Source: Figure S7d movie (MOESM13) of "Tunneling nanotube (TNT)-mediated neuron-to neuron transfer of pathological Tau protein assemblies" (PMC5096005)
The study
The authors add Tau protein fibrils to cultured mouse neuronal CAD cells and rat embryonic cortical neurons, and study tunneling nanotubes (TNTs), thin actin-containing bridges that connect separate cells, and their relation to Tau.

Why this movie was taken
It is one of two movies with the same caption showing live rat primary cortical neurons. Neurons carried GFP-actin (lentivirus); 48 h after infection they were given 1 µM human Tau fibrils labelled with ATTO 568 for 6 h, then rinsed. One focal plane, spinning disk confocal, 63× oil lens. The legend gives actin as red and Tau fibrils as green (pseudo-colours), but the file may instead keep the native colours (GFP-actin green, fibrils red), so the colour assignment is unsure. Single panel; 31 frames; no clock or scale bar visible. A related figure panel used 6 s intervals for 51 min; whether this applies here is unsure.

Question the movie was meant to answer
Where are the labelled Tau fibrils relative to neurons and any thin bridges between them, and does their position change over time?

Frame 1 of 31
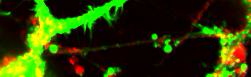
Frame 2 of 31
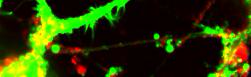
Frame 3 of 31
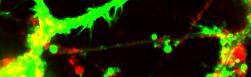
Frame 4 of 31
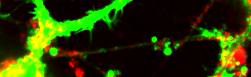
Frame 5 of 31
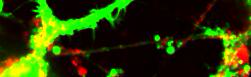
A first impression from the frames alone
One spot on the dendrite-like shaft seems to produce filopodia three times. In the close-ups, a filopodium stands at this edge in frames 1-3 and folds away by frame 5. A short spike appears in about frames 14-17 and disappears. A straight filopodium then appears from about frames 23-24, collapses to a stub and regrows by 31. Judged against the fixed Tau-positive spot in the shaft, all three bases lie at nearly the same place, whereas the edge just proximal to it stays smooth. The notes describe the first and last episodes separately and do not mention the middle one or the shared base. A retained nucleation or adhesion complex would explain this, rather than random sites. The distances are judged by eye.

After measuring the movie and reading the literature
One neuron edge spot carries three successive spikes
Over about three minutes, one small spot on a single cultured neuron's branch carried three short spikes in turn, but only one of the three was clearly seen arising there, so the movie does not show that the spot remembers where to sprout.

What could not be tested comes first: there is one neuron, one movie, three spikes, no z-stack and no marker of a seed. The mechanism is therefore untested.

The lower edge of the left neuron's thick process carries short actin spikes that come and go within seconds. After aligning frames on the Tau signal in the shaft, which holds the reference spot to about 1 px, 3 of 3 spikes stand at one position. Just off the edge their mean centres are 2.65, 1.49 and 2.27 px distal to the reference, and each spike is 2.4-3.7 px wide as imaged. Four different registrations give mean spreads of 0.9-1.4 px, or roughly 0.2-0.3 µm using the bar in Fig. 6b. Single frames differ by up to 2.4 px. Between spikes the site is dark a few pixels out, although weak bumps remain close to the edge. The stretch just proximal carries no standing spike.

Only 1 of 3 births is clearly seen in place. The first spike is already there at frame 1; it swings sideways and flattens onto the edge by frame 4. The second is a stub about 1 µm tall, rising from a swelling at about frame 10 and standing until frame 17. The third is first seen 4.5-5 px out in frame 23 and reaches 2.1-2.4 px by frame 25. An earlier bump had moved from the neighbouring protrusion in frames 19-21, but frame 22 breaks the trail, so one continuous slide is not shown. The third spike then collapses to a stub and regrows.

A retained seed would fit. So would ordinary turnover next to a persistent protrusion cluster, and other positions along this edge hold protrusions for long periods. Three random bases would fall this close in 2-4% of draws, two in 16-23%; the spot was chosen after looking, so the smaller figure flatters the finding. The shaft is saturated in actin, hiding any patch at the base. A filopodium tilting through the focal plane is not excluded, though the first spike folds within the plane.

The paper does not discuss these spikes. Fig. 6b shows the field but follows Tau in the bridge; panels d-f of Fig. S7 could not be displayed. The related neuron movies are Tau-only views of the same field, so there is no replicate. The nearest work opened, on MIM foci that license dendritic filopodia, already supplies the local-seed idea. What remains is a single anecdote of one spot occupied three times.

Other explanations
1. Retained local seed (actin patch, MIM/Arp2/3 or adhesion) re-used after collapse. For: co-location, swelling before spike 2, regrowth of spike 3 from its stub at the same base. Against: spike 3 is first seen off the site, birth of spike 1 unseen, GFP-actin in the shaft saturated so no patch could be seen. About 0.2.
2. One filopodium tilting through the single focal plane. For: faint spike 2, full-length spike 3 in one step at frame 24. Against: spike 1 folds within the plane, spike 3 is displaced when first seen. No z-stack, so not excluded. About 0.15.
3. Display or registration artefact. Against: no repeated frames or intensity steps, four registrations agree. Clipping and compression affect amplitude. About 0.05.

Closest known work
Nearest: PMC9998662 (opened, passages): cultured cortical neurons; MIM foci on the dendrite precede and license filopodium initiation and are proposed as Arp2/3 hotspots, 5 s kymographs. Same: cell class, timescale, local seed. Differs: molecular markers, many cells. Left as new here: only the anecdote that one spot carries three successive spikes with gaps; the passages read do not score this.
PMC4381785 (opened, passages): actin patches seed exploratory filopodia in hippocampal neurons; re-use of one spot not found in passages read.
PMC6168249 (opened, passages): actin blobs stall at future branch sites in fly dendrites (83% of 53 new branches), some derived from retracting neighbours.
PMC12516318 (opened, passages): Spire-dependent actin burst before outgrowth, fly.
PMC8290545 (opened, passages): repeated filopodia-like growth with pauses in one worm branch.
PMC6105721 (opened, passages): fly dendritic filopodia, most movements under 2 µm and under 2 min, similar to these spikes.

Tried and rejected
Needed but not possible here: z-stack or membrane label, seed or adhesion markers, a second neuron, longer record.
Run: alternate registrations, agree. Chance model: not treated as a test, since the site was picked after viewing and there are three events. Top-edge kymograph: one protrusion at about +14 px decays, one at about +20 px persists, no repeated births. A single continuous slide in frames 19-25, claimed in my first draft, is withdrawn: frame 22 breaks it. The automatic tip measure fails at frames 3 and 6, where a neighbouring filament or folded spike is picked up.

